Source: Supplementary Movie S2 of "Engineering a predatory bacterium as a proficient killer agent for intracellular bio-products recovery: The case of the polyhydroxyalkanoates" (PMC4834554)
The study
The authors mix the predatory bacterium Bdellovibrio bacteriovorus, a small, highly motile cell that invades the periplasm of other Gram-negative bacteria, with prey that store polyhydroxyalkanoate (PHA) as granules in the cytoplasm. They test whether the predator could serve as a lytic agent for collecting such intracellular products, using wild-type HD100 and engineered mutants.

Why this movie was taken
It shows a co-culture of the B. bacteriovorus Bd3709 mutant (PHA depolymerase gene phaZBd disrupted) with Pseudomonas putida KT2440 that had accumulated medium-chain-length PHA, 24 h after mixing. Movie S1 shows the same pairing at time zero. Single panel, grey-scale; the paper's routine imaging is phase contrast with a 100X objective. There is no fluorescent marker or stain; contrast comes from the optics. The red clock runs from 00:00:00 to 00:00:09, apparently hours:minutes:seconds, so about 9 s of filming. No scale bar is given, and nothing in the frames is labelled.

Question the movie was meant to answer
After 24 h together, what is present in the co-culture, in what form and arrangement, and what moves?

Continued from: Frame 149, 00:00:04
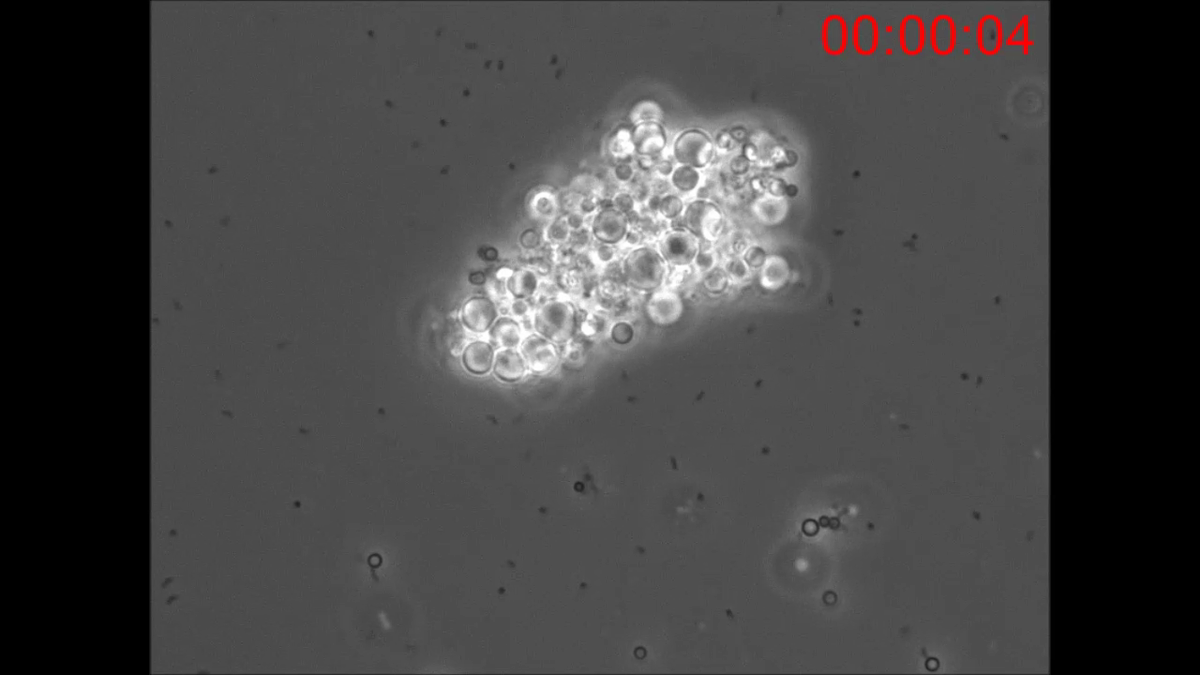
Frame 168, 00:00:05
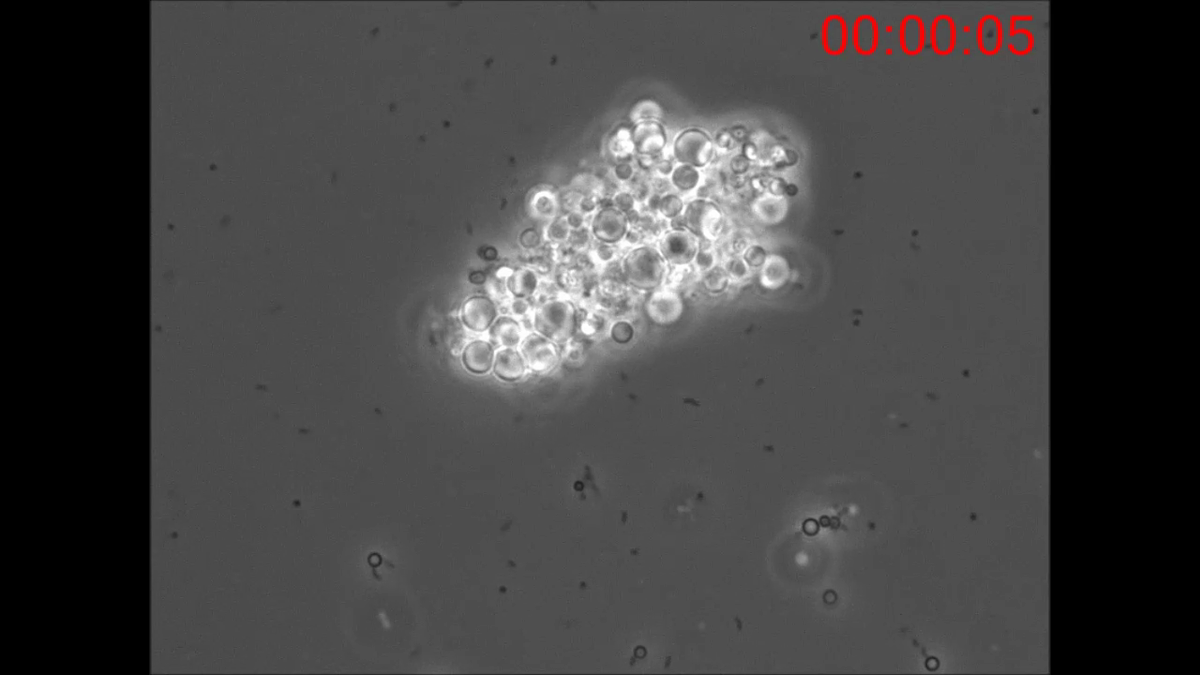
The predators keep searching and the released material stays intact, with no new lysis visible. Elongated cells in the open liquid take new positions and headings, while many compact cells hold their spots. Below the cluster, two small cells now appear lined up end to end. They could be swimmers crossing or one longer cell, so this is not evidence of division.

The out-of-focus refractile body, already slowing, turns sideways and leaves the view within a few tenths of a second, while other bright bodies and the rings stay put. That rules out whole-field drift. The sudden turn, at roughly a swimmer's pace, makes towing or pushing by a predator more plausible, though no attached cell is visible.

Two more small cells attach to rings by one end. The lower-edge ring, bare until now, has had a cell pointing away from it for about half a second, and the isolated ring has gained a second cell beside the docked one. Their end-on posture suggests contact through a pole, as in Bdellovibrio's attachment, rather than sideways passing; neither shows entry. The cluster's spheres keep their facets and contacts, so swimming around the deposit does not visibly disturb it.

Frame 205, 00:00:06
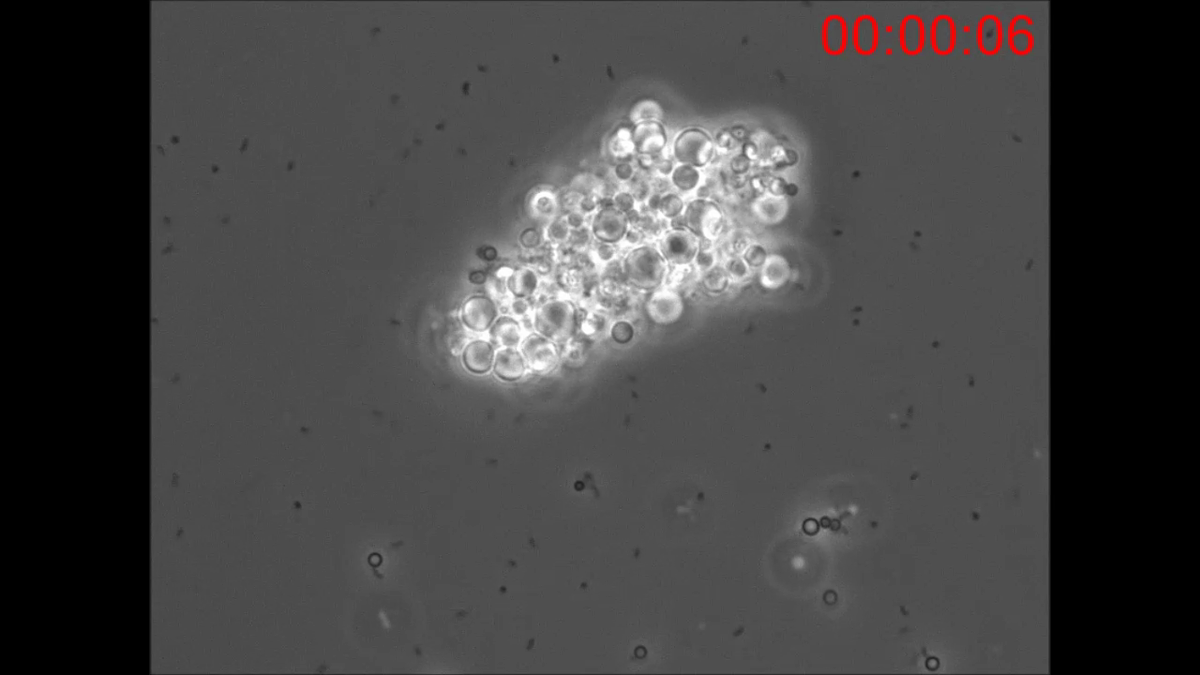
The predators keep swimming through a field of inert remains, and contacts with rings prove reversible. On the isolated ring the second cell stays end-on for about a second, pivoting around its attached end, and then swims off, while the first docked cell remains. The cell on the lower-edge ring has left after roughly half a second. Below the cluster, the branched group of dark bodies beside a ring loses its upper arm, so at least one of those bodies was probably a cell that let go. In other work, Bdellovibrio's contact with prey begins with a reversible attachment before committed invasion (PMC8289219). These releases would fit such probing, or weak sticking to a surface that is not usable prey. No entry is visible.

The two cells lined up below the cluster are no longer together, which fits two swimmers crossing. More small cells now appear in the open liquid on the side of the ring with the tether and toward the top. Swimmers entering the focal plane or the view explain this best; reproduction could not add cells in a second, and no shell bursts. Many compact cells scattered among them hold their spots.

The cluster keeps every sphere contact despite this traffic, so the probable PHA deposit remains cohesive and the swimmers show no obvious gathering around it.

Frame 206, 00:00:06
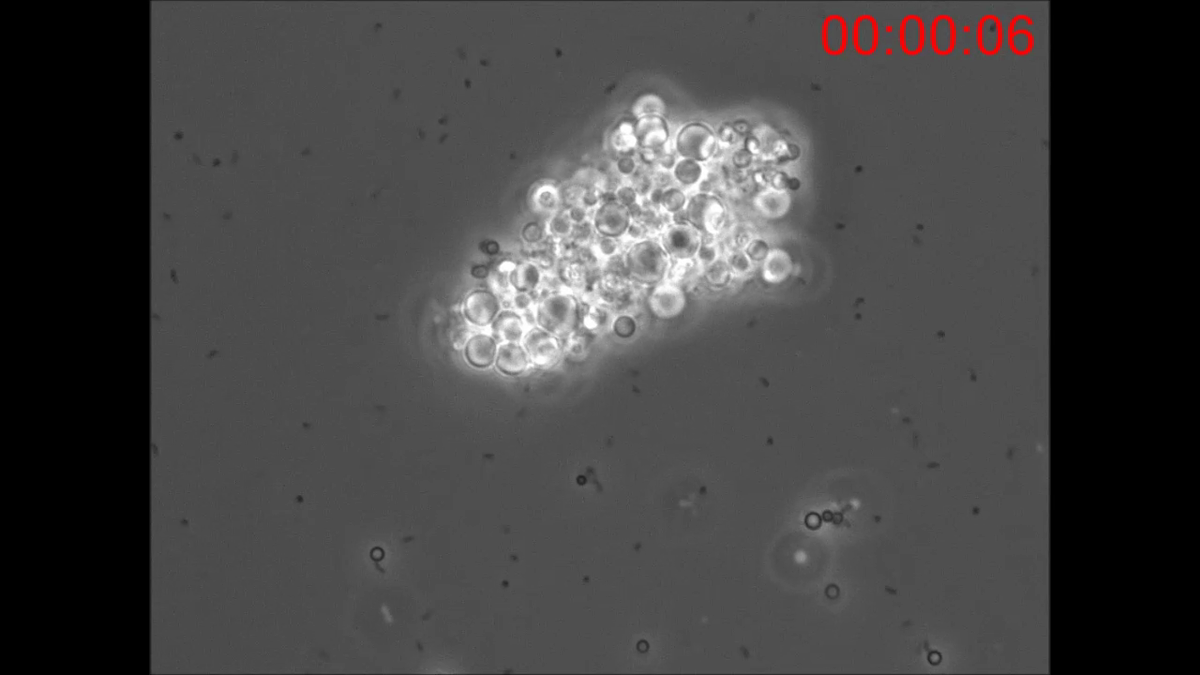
The predators keep searching around an unchanged deposit. The cluster, rings, compact cells and even the out-of-focus bright bodies all shift by the same small amount in one direction. That is movement of the sample relative to the camera, so this larger step is neither motility nor flow.

Beyond that shared shift, several elongated cells in open liquid still take new positions or drop out of focus. One near the top of the cluster moves about a cell length or two and turns, as a flagellated swimmer would. Many compact cells keep their spacing to the rings, consistent with adhesion to the glass.

The isolated ring keeps its docked cell, now barely swinging. The ring in the lower corner still carries the short dark body it has had since the start of the film, so this contact is a lasting one, but it shows no entry. The cluster moves as one body, its spheres keeping every neighbour and facet, so the probable PHA neither merges further nor sheds droplets.

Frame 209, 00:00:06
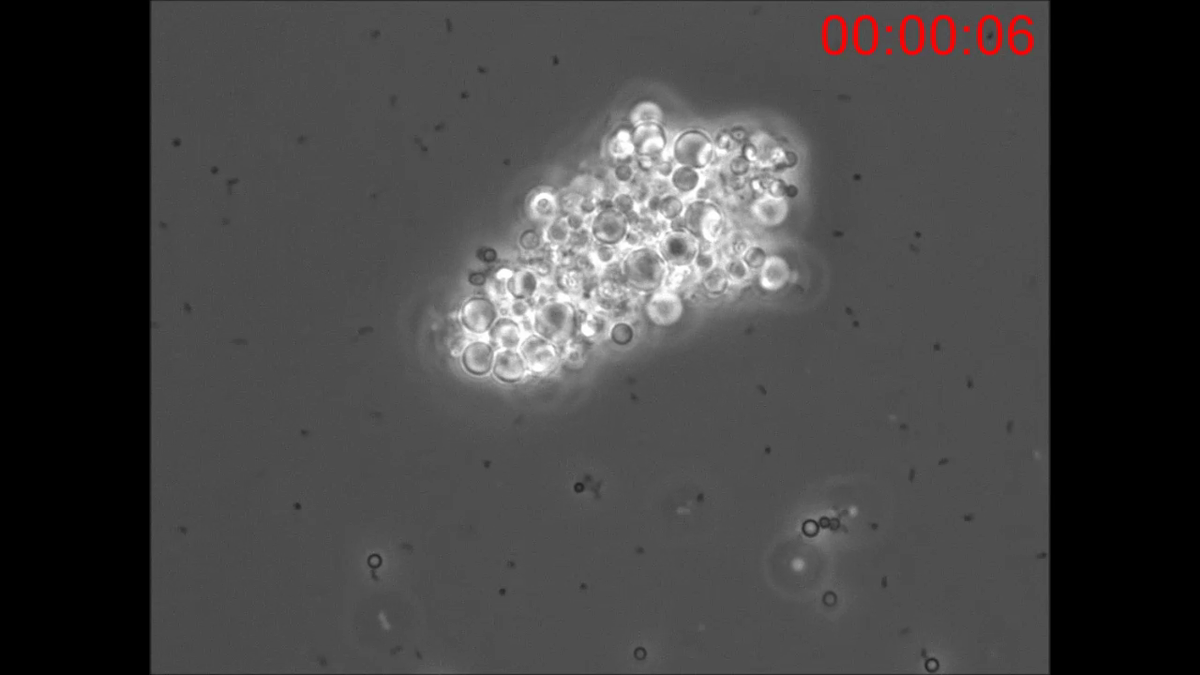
The predators keep swimming around a deposit that stays mechanically whole. The cluster, rings and compact cells jump back together to where they were before the last shift, so that was a knock to the sample and not a drift. Relative to these landmarks, several elongated cells turn or move about a cell length or more in unrelated directions, as independent swimmers would, while many compact cells keep their spacing, as expected of attached cells.

The docked cell swings from its slant back to nearly straight, so the pause in the last note was temporary. The ring below the cluster keeps its branched group and briefly has one more dark body against it, probably a swimmer. The lasting bodies could be bound predators or debris, and none visibly enters.

At the cluster's margin, small dark-rimmed spheres resemble the isolated rings. Some isolated rings may therefore be droplets of the same material, though bdelloplasts stuck to the deposit could look similar. The large spheres keep their flattened contacts without fusing, detaching or visibly eroding.

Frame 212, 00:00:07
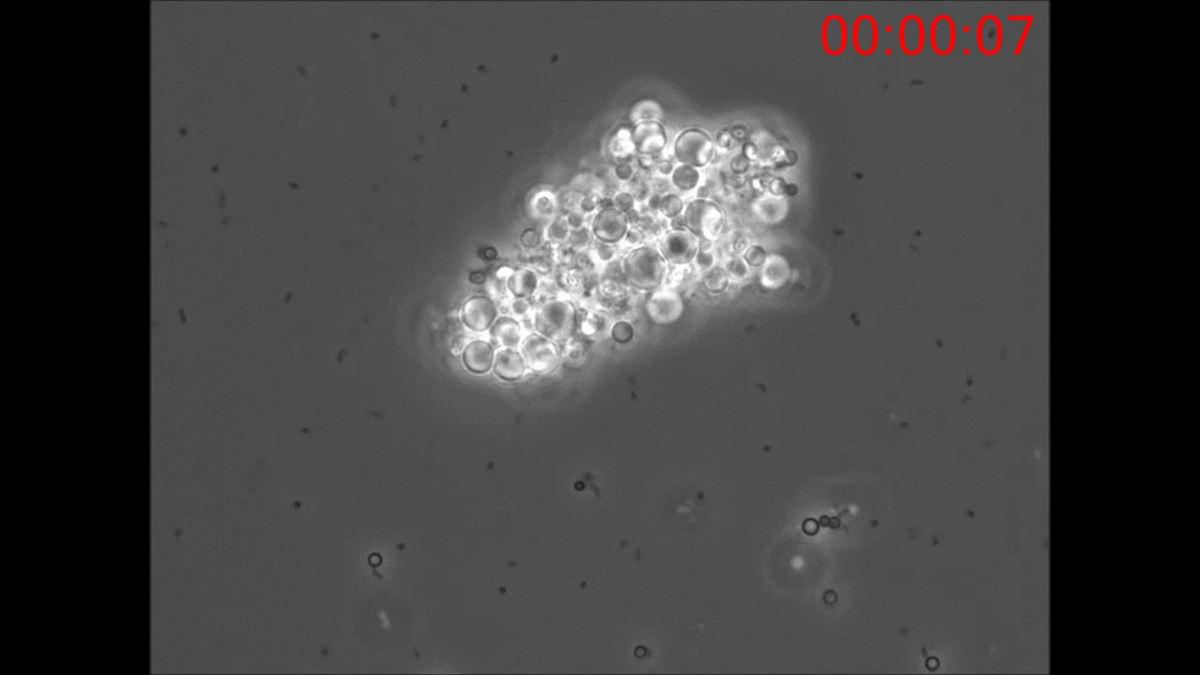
The predators keep searching and the deposit stays intact, with no new shell bursting. Beyond a very small shared shift, elongated cells on the side of the cluster away from the ring chain change place or heading, and several near the ring chain drop out of focus, as independent swimmers would. Many compact cells hold their spots, but one dark dot toward the upper edge creeps about a cell length in small steps. That is slower than the swimmers, so it is probably a loose cell moved by Brownian motion or swimming weakly, another sign that compactness does not prove attachment.

The docked cell swings from nearly straight back to a slant, its near end still on the ring. The extra body at the branched group below the cluster has left within a tenth of a second, as a passing swimmer would, and the remaining bodies only jiggle. A small cell touches the lower-edge ring. The corner ring keeps its dark body, without visible entry.

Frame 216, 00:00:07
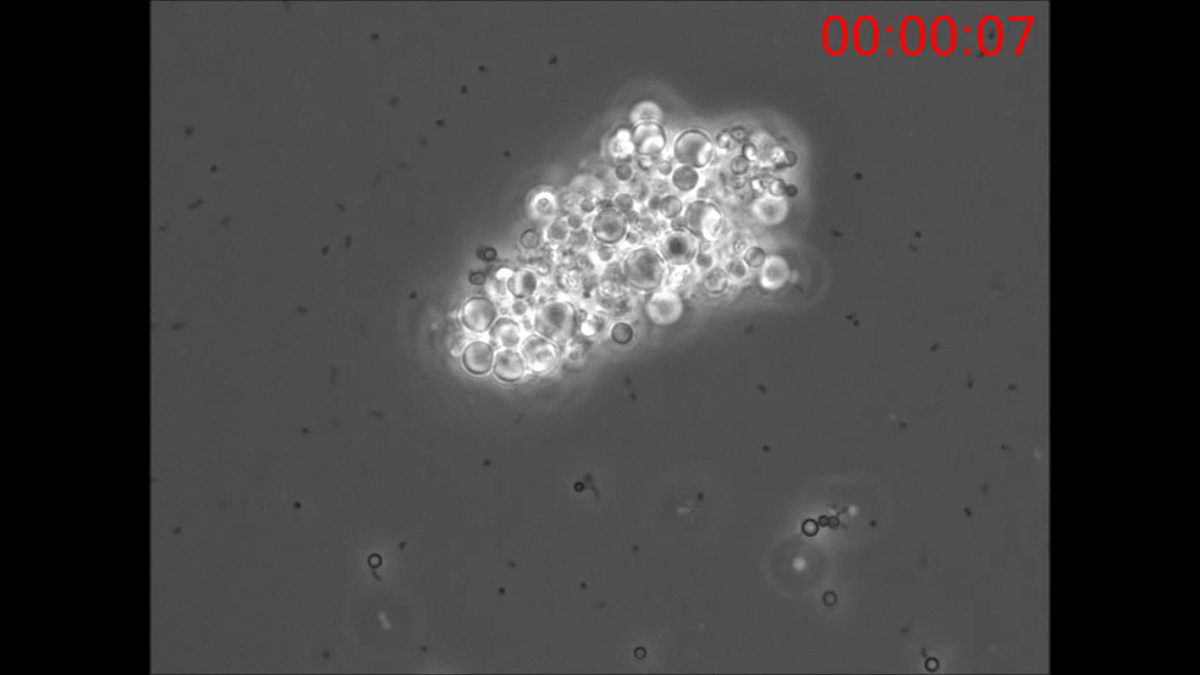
The predators keep searching, and the deposit remains mechanically stable, with no lysis or entry visible. On the side of the cluster away from the ring chain, one elongated cell moves about two cell lengths in a nearly constant direction and fades, as expected of a swimmer leaving the focal plane. Other cells there appear, vanish or turn, some probably also by crossing focus. Many compact cells keep their spacing to the rings, so the split between swimmers and probably glass-attached cells persists.

The close pair between the cluster and the edge stays together but changes its angle slightly, so these cells may be weakly anchored or jiggling, not rigidly fixed.

The tethered ring's appendage stays slanted, and the corner ring keeps its elongated neighbour, extending both contacts without showing infection. The bright out-of-focus body below the chain shifts only slightly relative to the rings, consistent with Brownian motion. The cluster's spheres neither fuse nor separate.

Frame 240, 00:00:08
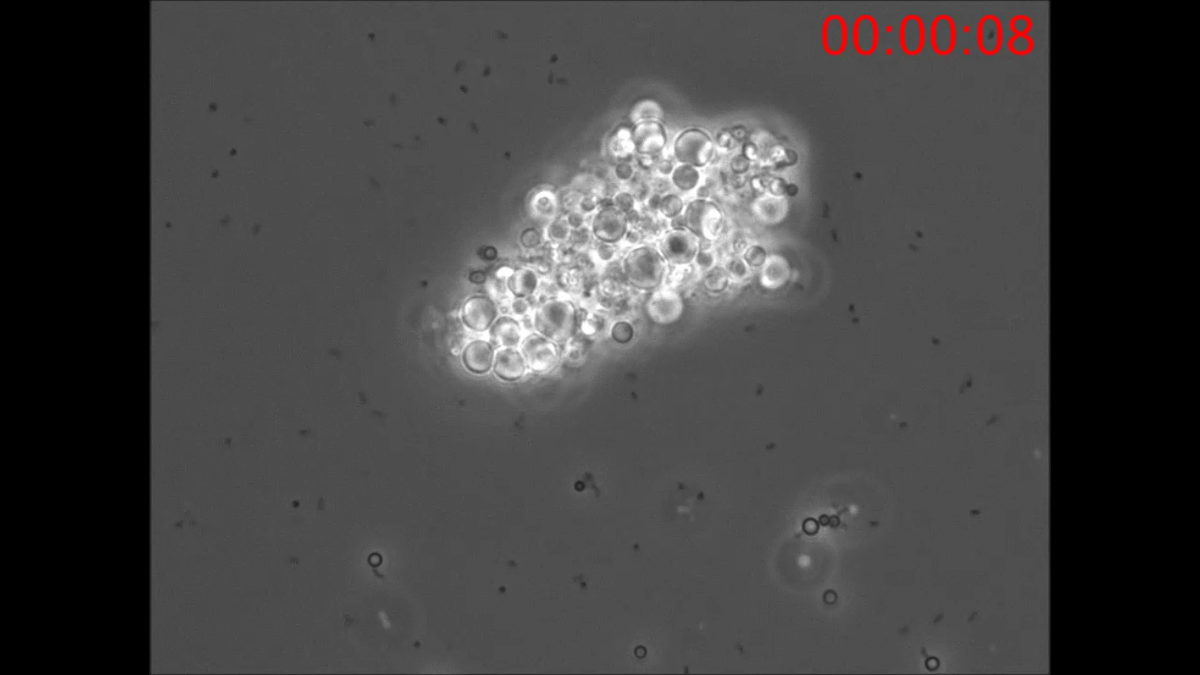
The predators keep searching over this longer interval, and the deposit stays whole, with no lysis or entry visible. Elongated cells in open liquid take new places in unrelated directions, while many compact cells hold their spots relative to the rings, as before. Some stationary cells gain a close neighbour, including one below the cluster and one toward the upper edge, probably passing swimmers.

The close pair between the cluster and the edge keeps rearranging: one cell holds its place while its partner swings around it, closes on it and opens again. The partner is therefore loosely held, not swimming free, and the pair does not look like joined or dividing cells.

The largest ring of the chain keeps the small dark body that has hung from its outer side, pivoting, since the film began, so it too has a lasting one-ended contact. The docked cell on the isolated ring now stays in its slant almost without swinging, as though its hold has stiffened or its body has touched the glass. The corner ring and branched group keep their contacts, again without entry. The cluster's facets persist, so the probable PHA remains stable on this timescale; seconds are too short to judge slow degradation.

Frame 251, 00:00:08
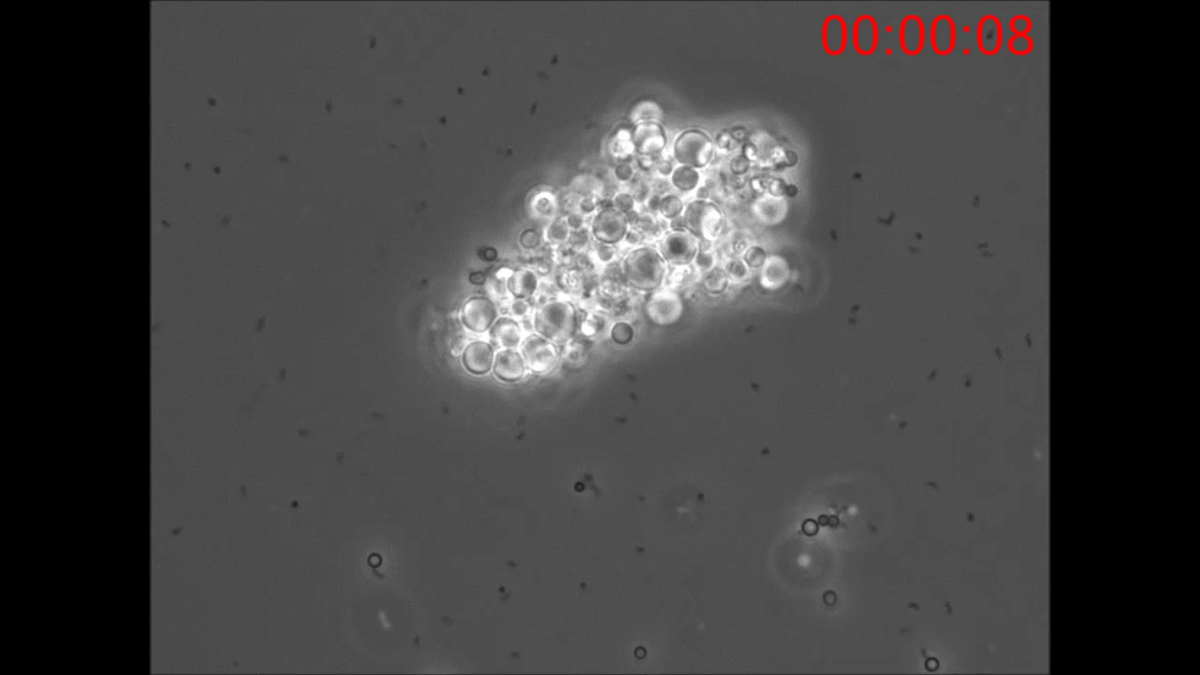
The predators keep searching around an unchanged deposit, with no new lysis or entry visible. Several small cells in the liquid beyond the upper end of the cluster leave their places while others appear nearby, as expected of swimmers crossing the focal plane. On the side facing the clock, a few cells come together in a close group. No prey cell is evident between them, so this is probably a chance crossing, not shared hunting or division.

Contacts with stationary cells turn over in both directions: one cell below the cluster loses its companion, while another gains one. The pair that had opened between the cluster and the edge stays close and only changes its angle, so its earlier separation was probably jiggling on weak anchors and not one cell swimming off.

The tethered appendage, corner-ring neighbour and branched group persist, extending contact without infection. The cluster's spheres keep their facets, so the probable PHA still neither merges nor sheds droplets.

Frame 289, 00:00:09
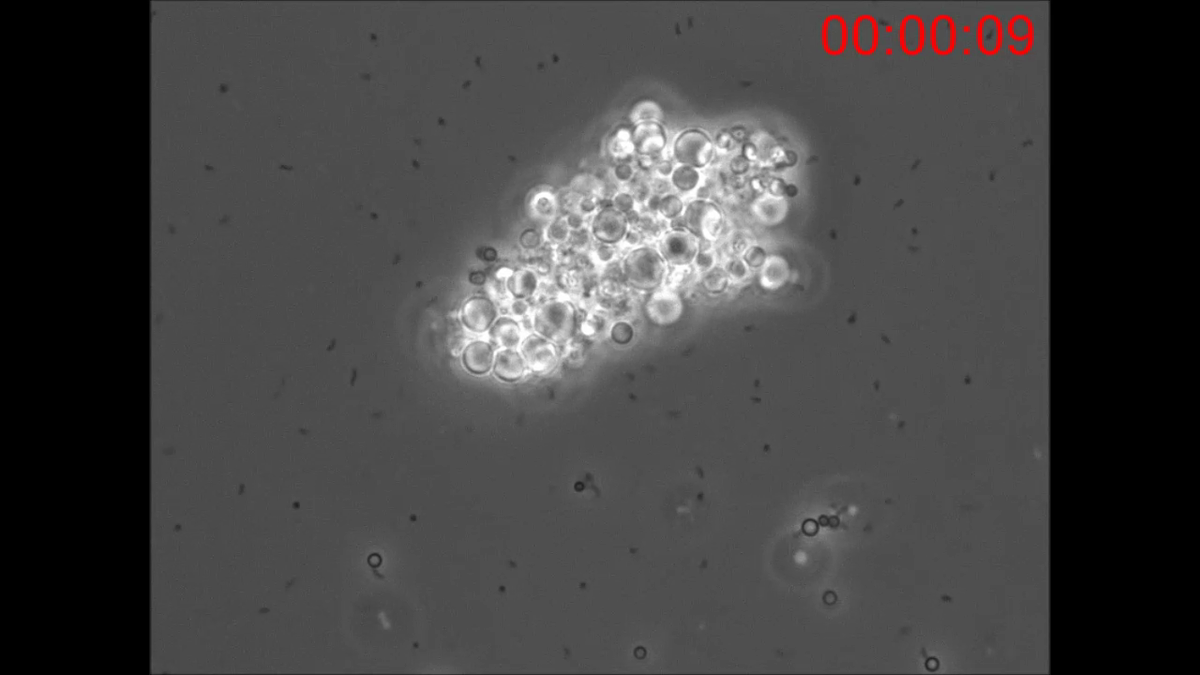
The predators keep searching to the end of this interval, and the deposit remains whole, with no lysis or entry visible. Elongated cells take new places and headings on every side of the cluster, while compact cells scattered among the rings hold their spots, as glass-attached cells would. The close group on the side facing the clock has dispersed, which supports a chance crossing over shared hunting.

The partner in the close pair between the cluster and the edge has swung in until the two cells overlap and look almost like one; neither is seen to leave. The isolated ring receives another end-on cell for about a third of a second before it departs, while the first docked cell keeps its fixed slant. So the same ring holds one cell firmly and releases others. The corner ring keeps its dark body, and the branched group persists.

The cluster's spheres keep their contacts and facets. Over these nine seconds, the movie supports motile predators among stable, probably PHA-rich remains, but cannot show how much polymer survived.

